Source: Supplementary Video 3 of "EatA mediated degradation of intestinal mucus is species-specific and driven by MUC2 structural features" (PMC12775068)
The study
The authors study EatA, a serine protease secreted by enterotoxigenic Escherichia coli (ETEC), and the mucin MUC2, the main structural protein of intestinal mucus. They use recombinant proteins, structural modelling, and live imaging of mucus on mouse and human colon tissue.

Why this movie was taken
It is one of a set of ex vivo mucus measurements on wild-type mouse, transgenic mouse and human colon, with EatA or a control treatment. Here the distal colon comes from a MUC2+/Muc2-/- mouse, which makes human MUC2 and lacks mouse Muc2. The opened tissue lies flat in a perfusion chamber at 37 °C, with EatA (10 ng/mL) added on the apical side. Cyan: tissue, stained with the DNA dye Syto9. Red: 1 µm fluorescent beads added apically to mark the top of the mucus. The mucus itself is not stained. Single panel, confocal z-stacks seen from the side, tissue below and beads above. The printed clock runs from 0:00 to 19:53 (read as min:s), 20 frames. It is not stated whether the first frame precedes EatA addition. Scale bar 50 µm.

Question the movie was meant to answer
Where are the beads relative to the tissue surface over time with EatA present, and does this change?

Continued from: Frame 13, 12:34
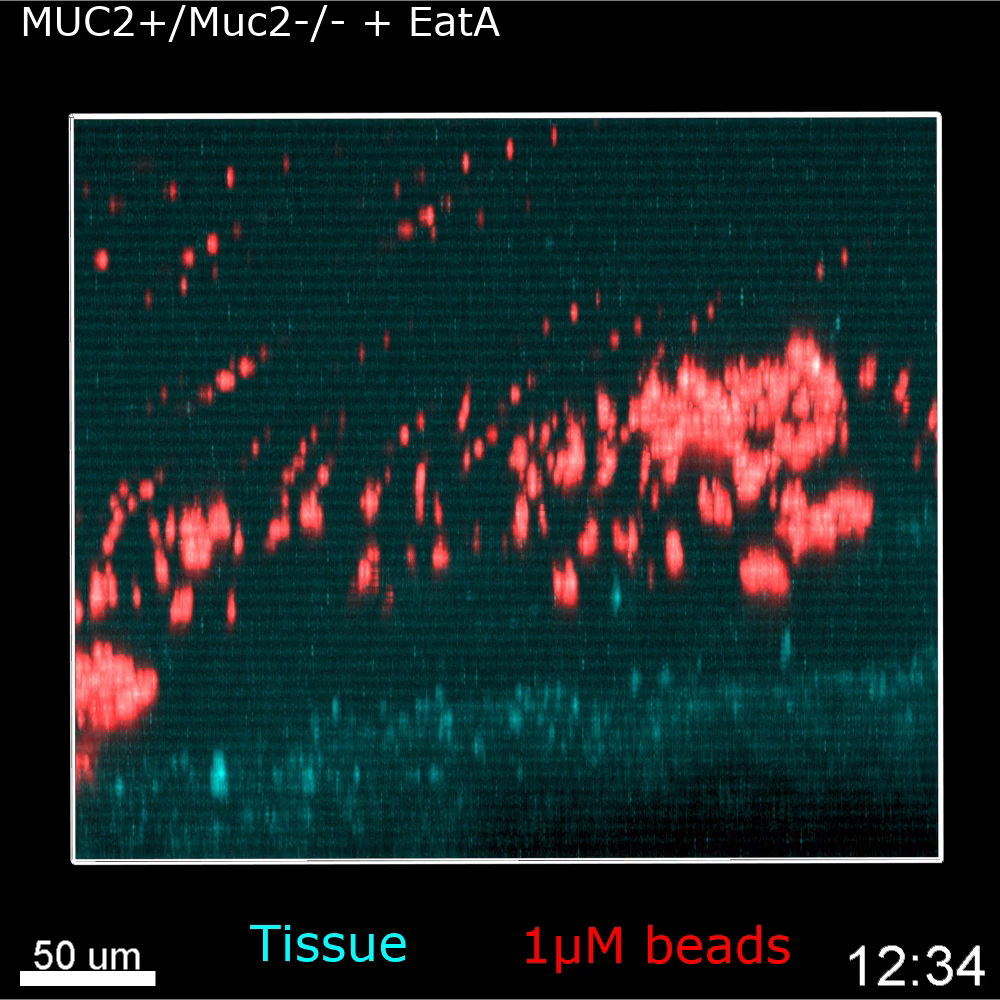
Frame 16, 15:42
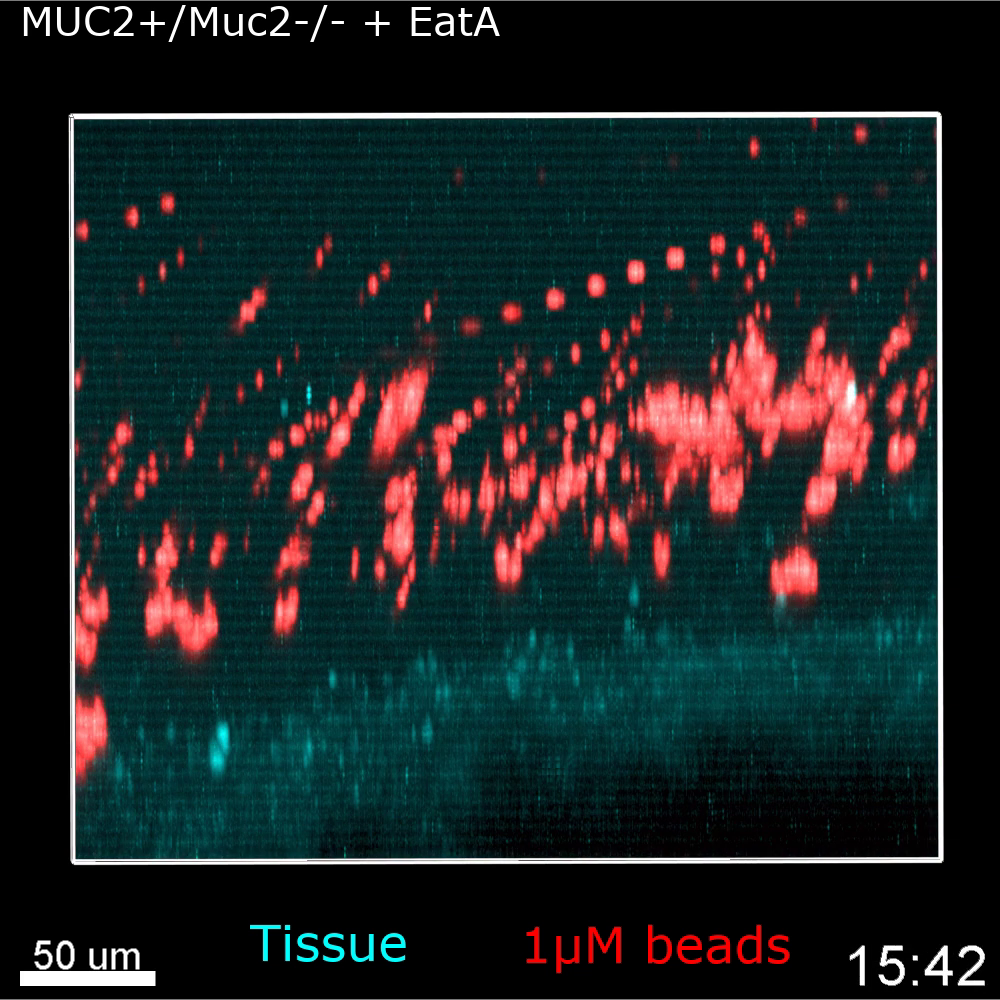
The rising epithelium is closing on beads that no longer lift with it, so the human MUC2 gel has lost much of its ability to hold a fixed spacing. The tissue climbs another 10–17 µm, yet the larger deep clump over the central epithelium stays level and its gap halves, from about 31 to 16 µm. A Syto9-stained particle among the upper beads sinks about 10 µm, so outer material is moving against the tissue too.

The inner gel also loses lateral hold. The two deep clumps drift in opposite directions, by about 11 and 21 µm, which a uniform slide wouldn't produce. The aggregate that slid earlier breaks up or leaves by 14:39, and slanted bead streaks later extend deeper.

Over the lower epithelium, the leading clump sinks about 18 µm while sliding partly out of view; its body now overlaps the height of the tissue edge, though contact remains unproven. EatA severing MUC2 links would explain this loss of cohesion, with flow probably carrying loosened pieces.

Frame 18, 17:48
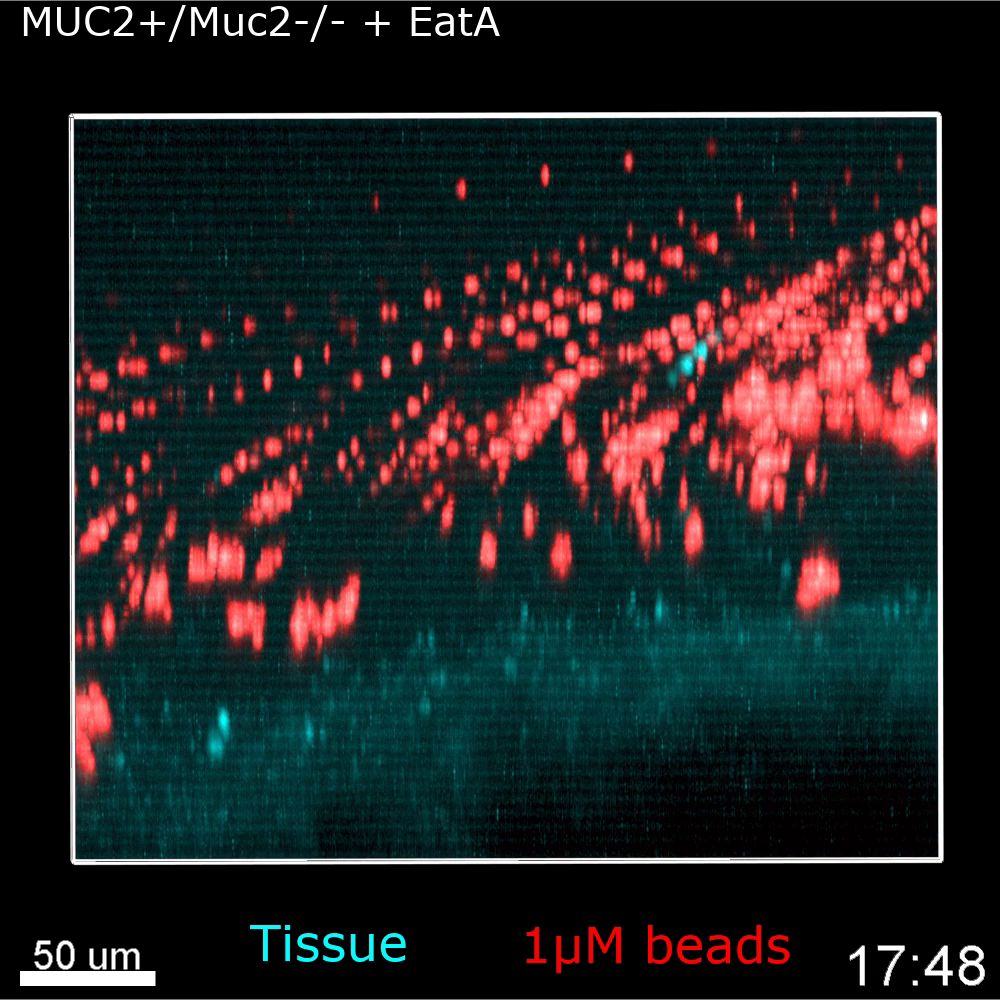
The human MUC2 gel has almost stopped separating beads from parts of the epithelium, but what remains is patchy rather than gone. The tissue rises another 8–10 µm across most of the field, about equally in both minutes, while the larger deep clump sinks 3–5 µm; its lower tip now reaches the height of the tissue edge, although contact can't be proven from the side. A smaller clump nearby rises about as much as the tissue and keeps a gap of about 20 µm, so some mucus still carries its beads upward.

Over the central epithelium, outer material slides farther than the deepest. The dense upper aggregate and its Syto9-stained particle slide together by about 27 µm, that particle sinking about 9 µm, while the larger deep clump slides only about 9 µm. Outer material therefore still coheres while slipping over a more retained base here. Loose beads stream above in far greater numbers, probably shed from elsewhere. EatA cutting some MUC2 links fits this fragmentation, with flow supplying the force.

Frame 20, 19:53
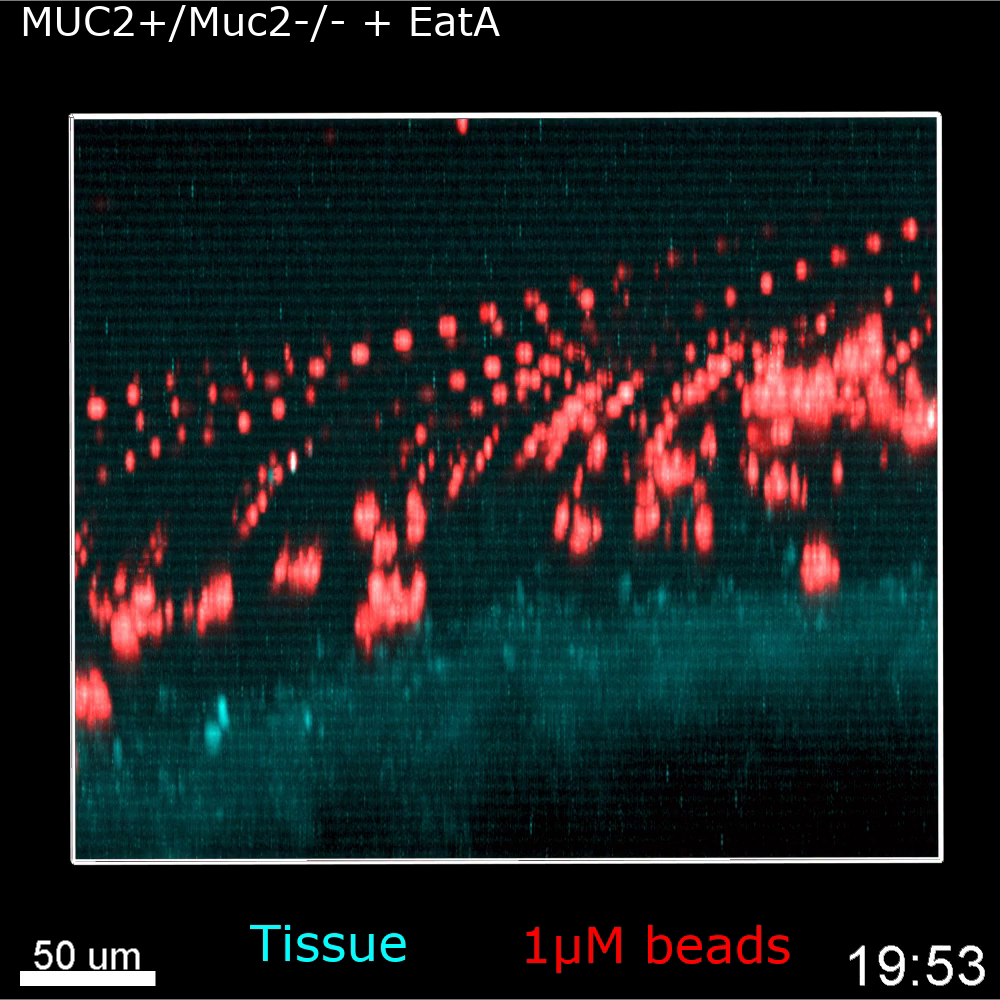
The human MUC2 barrier ends the movie thinned and patchy, with some bead clumps near the epithelium and others still held away. The tissue rises about 5 µm centrally and up to 9 µm at its higher side, and the large deep clump rises 6–7 µm with it, keeping its tip at the tissue edge; it may rest on a thin remnant of mucus or on the cells. The dense upper aggregate rises only about 3 µm and remains about 50–55 µm away, so it still has some support. It has almost stopped sliding: its Syto9-stained particle stays in place within it, shifting only about 3 µm.

Another deep clump, toward the lower epithelium, probably slides about 24 µm yet stays close to the tissue edge. Lateral hold thus varies from place to place, even near the base, and is not simply stronger the deeper the beads lie. Loose beads above the aggregate thin out, so most of those that were streaming past have probably been carried off by flow.

Overall, the loss of spacing and cohesion fits EatA cutting human MUC2, but tissue rise, flow and settling contribute. Without the control, this movie can't assign the cause, and axial blur leaves contact unproven.

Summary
Goblet cells secrete MUC2, whose disulfide-linked polymers form a hydrated gel; other work shows its attached inner part excludes bacteria-sized particles [PMC2923597]. Here human MUC2 replaces the mouse protein. At 0:00 this gel holds dense beads about 80–100 µm from the epithelium, with deeper singles near 45 µm.

Until 2:06, the tissue sinks about 30 µm and the lower edge of the beads sinks with it over most of the field. From 4:11 the outer layer compacts faster than the tissue drifts. Over the lower-lying epithelium, support yields first: a cohesive clump closes from about 55 µm (5:14) to 20–25 µm (7:19) and 5–10 µm (9:25). The tissue then rises while many deep clumps fail to rise with it, and by 15:42 bead material has thinned into clumps and streams. By 17:48–19:53 some clumps reach the height of the tissue edge, while a dense aggregate remains about 50–55 µm away.

EatA degrades purified MUC2 in other work [PMC6897418], so cutting MUC2 links would explain sagging, shear and fragmentation. Flow, settling and tissue movement also contribute.

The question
The beads start separated from the epithelium and end closer, patchily: the dense layer's lower edge is about 80–100 µm away at 0:00, whereas at 19:53 clumps range from the tissue edge to about 50–55 µm, with loose beads above. Drift alone can't explain this. The gap shrinks while the tissue is nearly still (7:19), and later the tissue rises without lifting the deep clumps.

The paper's control movie of the same mouse type (Supplementary Video 4) behaves differently. Its tissue also rises, by about 27 µm, but its beads rise about 25 µm with it, keep their pattern, and end within about 10 µm of their starting distance, with no streaming. That favours an effect of EatA, but it is one specimen, and here the bead layer is already rearranging in the first minute, so a looser starting gel or stronger flow isn't excluded. The mucus is unstained, and side projection cannot prove contact.

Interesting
1. Beads descend mainly as clumps. The gel may sag or collapse locally rather than open pores large enough for single beads. I'm moderately sure of the pattern, less of the cause, since beads may simply stick together. Labelling MUC2 and tracking non-adhesive beads of several sizes, with active or catalytically dead EatA, would test this.

2. The bead layer fragments and thins while loose beads stream above it. EatA may release outer mucus, leaving retained patches. I'm sure of the thinning, unsure that mucus leaves. Bead loss could also bias average distance. Stopping flow, assaying outflow for MUC2 fragments and imaging labelled mucus would help.

3. The epithelium sinks about 45 µm by 7:19, then rises unevenly, roughly 30 µm at its lower side and 60 µm at the other. It ends tilted, about 15 µm below its starting height on one side and 15 µm above on the other. This suggests tilting, muscle activity or swelling rather than pure focus drift. I'm confident in the movement, not its cause; control tissue rises too, but more evenly. Fixed chamber markers and a muscle relaxant would separate these.

